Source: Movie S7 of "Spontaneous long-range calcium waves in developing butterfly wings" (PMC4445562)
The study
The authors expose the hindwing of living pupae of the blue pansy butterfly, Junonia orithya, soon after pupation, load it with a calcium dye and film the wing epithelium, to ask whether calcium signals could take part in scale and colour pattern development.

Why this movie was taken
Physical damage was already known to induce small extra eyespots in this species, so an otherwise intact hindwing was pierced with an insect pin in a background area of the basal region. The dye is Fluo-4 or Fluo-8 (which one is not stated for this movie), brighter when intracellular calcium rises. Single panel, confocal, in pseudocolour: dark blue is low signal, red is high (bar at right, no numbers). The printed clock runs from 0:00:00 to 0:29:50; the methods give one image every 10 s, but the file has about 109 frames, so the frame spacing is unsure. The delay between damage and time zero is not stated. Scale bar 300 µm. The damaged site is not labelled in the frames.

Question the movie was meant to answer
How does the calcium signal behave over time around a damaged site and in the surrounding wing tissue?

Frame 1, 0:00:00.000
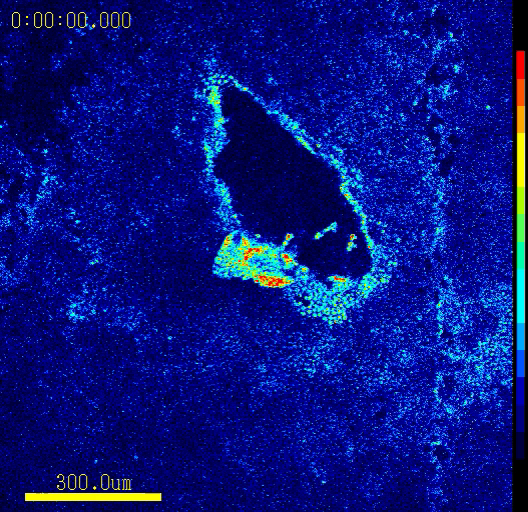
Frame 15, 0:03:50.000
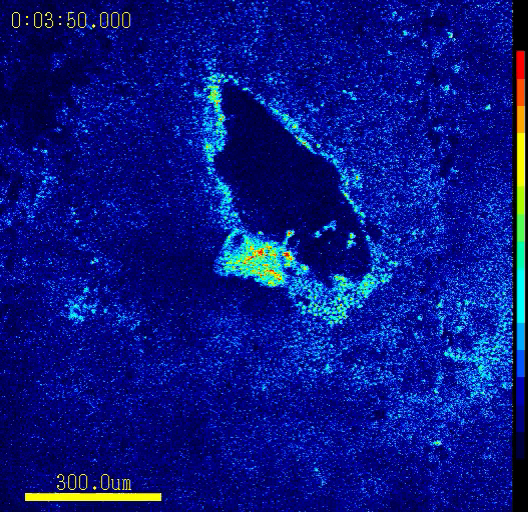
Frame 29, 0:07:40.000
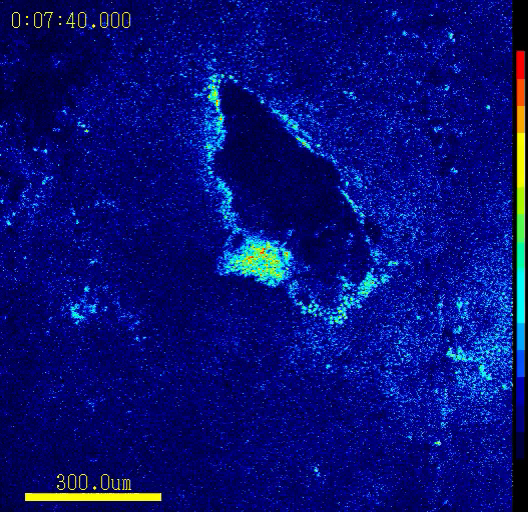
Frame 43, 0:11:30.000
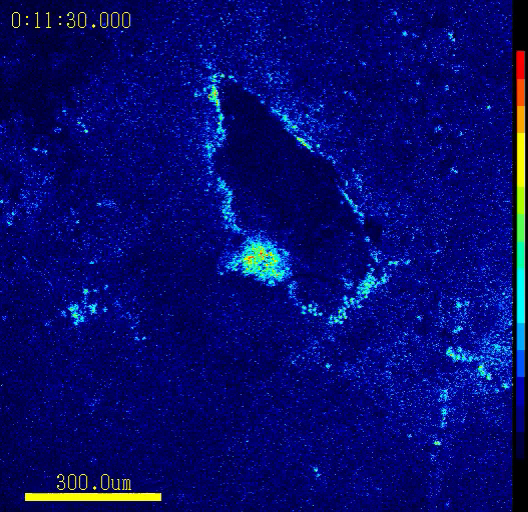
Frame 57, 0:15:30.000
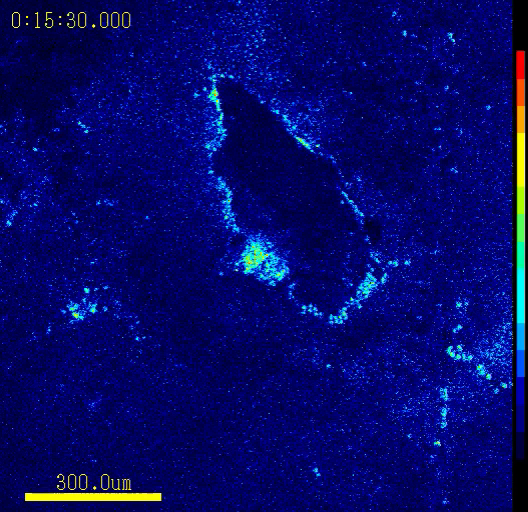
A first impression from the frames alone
The least visibly damaged part of the wound oscillates while the most damaged end stays silent. Seen: every clear repeated pulse arises along the narrow tip and its flanks. Tissue outside the rounded end and the damaged patch, where signal starts highest, fades after the first minutes and shows no comparable pulse. Inference: repeated signalling may need living, coupled edge cells, so crushed tissue may act as a sink or barrier instead of a source. Stretch at the tip is another possible drive. Differences in dye loading or focal plane could also contribute.

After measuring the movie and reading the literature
Wound pulses are patchy around the hole
Around one pin hole in a butterfly pupal wing, calcium pulses recur every seven to nine minutes beside the narrow end, while the damaged rounded end but also a clean-looking stretch of one side mostly fade, so one wound cannot show whether damage is the reason.

What cannot be tested comes first: whether the quiet cells are dead, uncoupled or merely dim. There is one wound of this shape, no viability marker and no recording before piercing.

The hole has a narrow tip, two flanks, a rounded end and a bright torn patch. Beside the tip the tissue pulses: the left flank at frames 21, 48, 73 and 104, every 7-9 minutes, the right flank more weakly. Between frames 28 and 62, 14 of 24 margin sectors show almost no rise. A pulse of the left flank's fractional size, added to those sectors, would have been detected in all 14. So an asymmetry is seen in that window; with another threshold the silent run is 10 sectors.

The first reader's version is too wide. After about frame 60 most of the silent arc is as dark as the empty gap, so later silence is untestable. The rounded end rose once early. Pulses also occur away from the hole, at the right edge and at the left. Of two tip events followed frame by frame, one is first seen beyond the tip.

Does silence follow damage? By eye, all 8 sectors beside the patch or rounded end are silent, which favours the idea; but 6 of 16 clean-looking sectors are silent too, and tissue farther out on that side fades likewise. Neighbouring sectors are not independent. I judge this undecided.

My preferred account, at about 0.4, is that the hole cuts across a patchwork of locally oscillating tissue with uneven dye. The controls are divided. In the one other wound movie, S6, 15 of 16 sectors pulse, about every 4-5 minutes. Phantom outlines on unwounded wing give a median silent run of 9 in S2, close to the real 10, but only 5 in S1 and 2 in S3; S1 is another wing region and S3 was not size-matched. Brightness predicts pulse size in both wound movies, so dye remains a serious rival.

The source paper already reports flickering round this hole, and its two plotted oscillating regions flank the tip; none samples the rounded end. A later paper from that laboratory reports 5-7 minute oscillations near punctures, with active and silent regions. What is left as new is a sector map of one margin.

The deciding test is many wounds with viability and coupling markers, filmed before and after piercing.

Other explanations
1. First reader: crushed tissue silences or absorbs the signal. About 0.22. Tests needed: viability dye, coupling or membrane marker, many wounds; none can be run here. For: by my visual assignment all 8 of 8 sectors beside the patch or rounded end (10-17) are silent, and all pulsing sectors are clean-looking; patch and rim start brightest and decay; laser wounds have zones of torn and later-lysing cells. Against: 6 of 16 clean-looking sectors are silent too; tissue at (405,210), about 100 um out, decays likewise; the rounded end rose early. Neighbouring sectors are not independent, so these counts are descriptive.
2. Low dye, bleaching or display floor as the full account: about 0.2; as a contributor after frame 60, nearly certain. For: silent sectors reach gap level; brightness versus pulse size r 0.60 (mid) and 0.64 (late) in S7, 0.96 in S6. Against: frames 28-62 pass the injection test in 14 of 14 sectors; early brightness correlates weakly the other way (r -0.31).
3. Stretch or curvature at the tip: about 0.05. Against: strongest pulses are on the left flank rather than at the tip, one of two events starts off the margin, and the S6 hole pulses nearly all round. Tension not measured.
4. Drift, focus or global intensity change: unlikely; smooth frame difference, common mode at most about 4%. Local focus change in the torn flap is not excluded.

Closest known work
Nearest: PMC11856899 (opened). Same species and laboratory, puncture wounds, oscillations of 5-7 min at and near the hole; some ROIs oscillate and others do not (second individual ROI 3 and third individual ROI 2 silent; a farther ROI can peak earlier). Left as new here: only a sector-by-sector map round one margin, with a silent arc at a time when the signal was still measurable.
PMC4445562 (source, opened): flickering round this hole, ROIs at the tip.
PMC6481807 (opened): sustained calcium events in clusters of corneal edge cells after a scratch, active and inactive cells. Different tissue; no link to damaged arcs in the passages read.
PMC8476025 (opened): zones of cell damage round laser wounds. No recurring pulses in the passages read.
PMC3629559, PMC4980486, PMC5317010 (listing only, not opened): wound flash, slow waves, local spikes.

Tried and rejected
Wide Gaussian detrending gave bumps near frames 50 and 80 even in the gap and background; replaced by rise above running minimum plus injection. 'Equal pulses hidden by dye' rejected for frames 28-62 only. A phantom criterion of run 13 or more with peak 0.35 or more was set before the rerun; the real wound (run 10) fails it, and 20% of S2, 0% of S1 and 0% of S3 phantoms pass. I use the run distributions instead, chosen after seeing this. S6 values from the small phantom contour had low baselines and are not relied on; its 16-sector traces are. In S6, the one sector without peaks is also the dimmest (early 1.17).

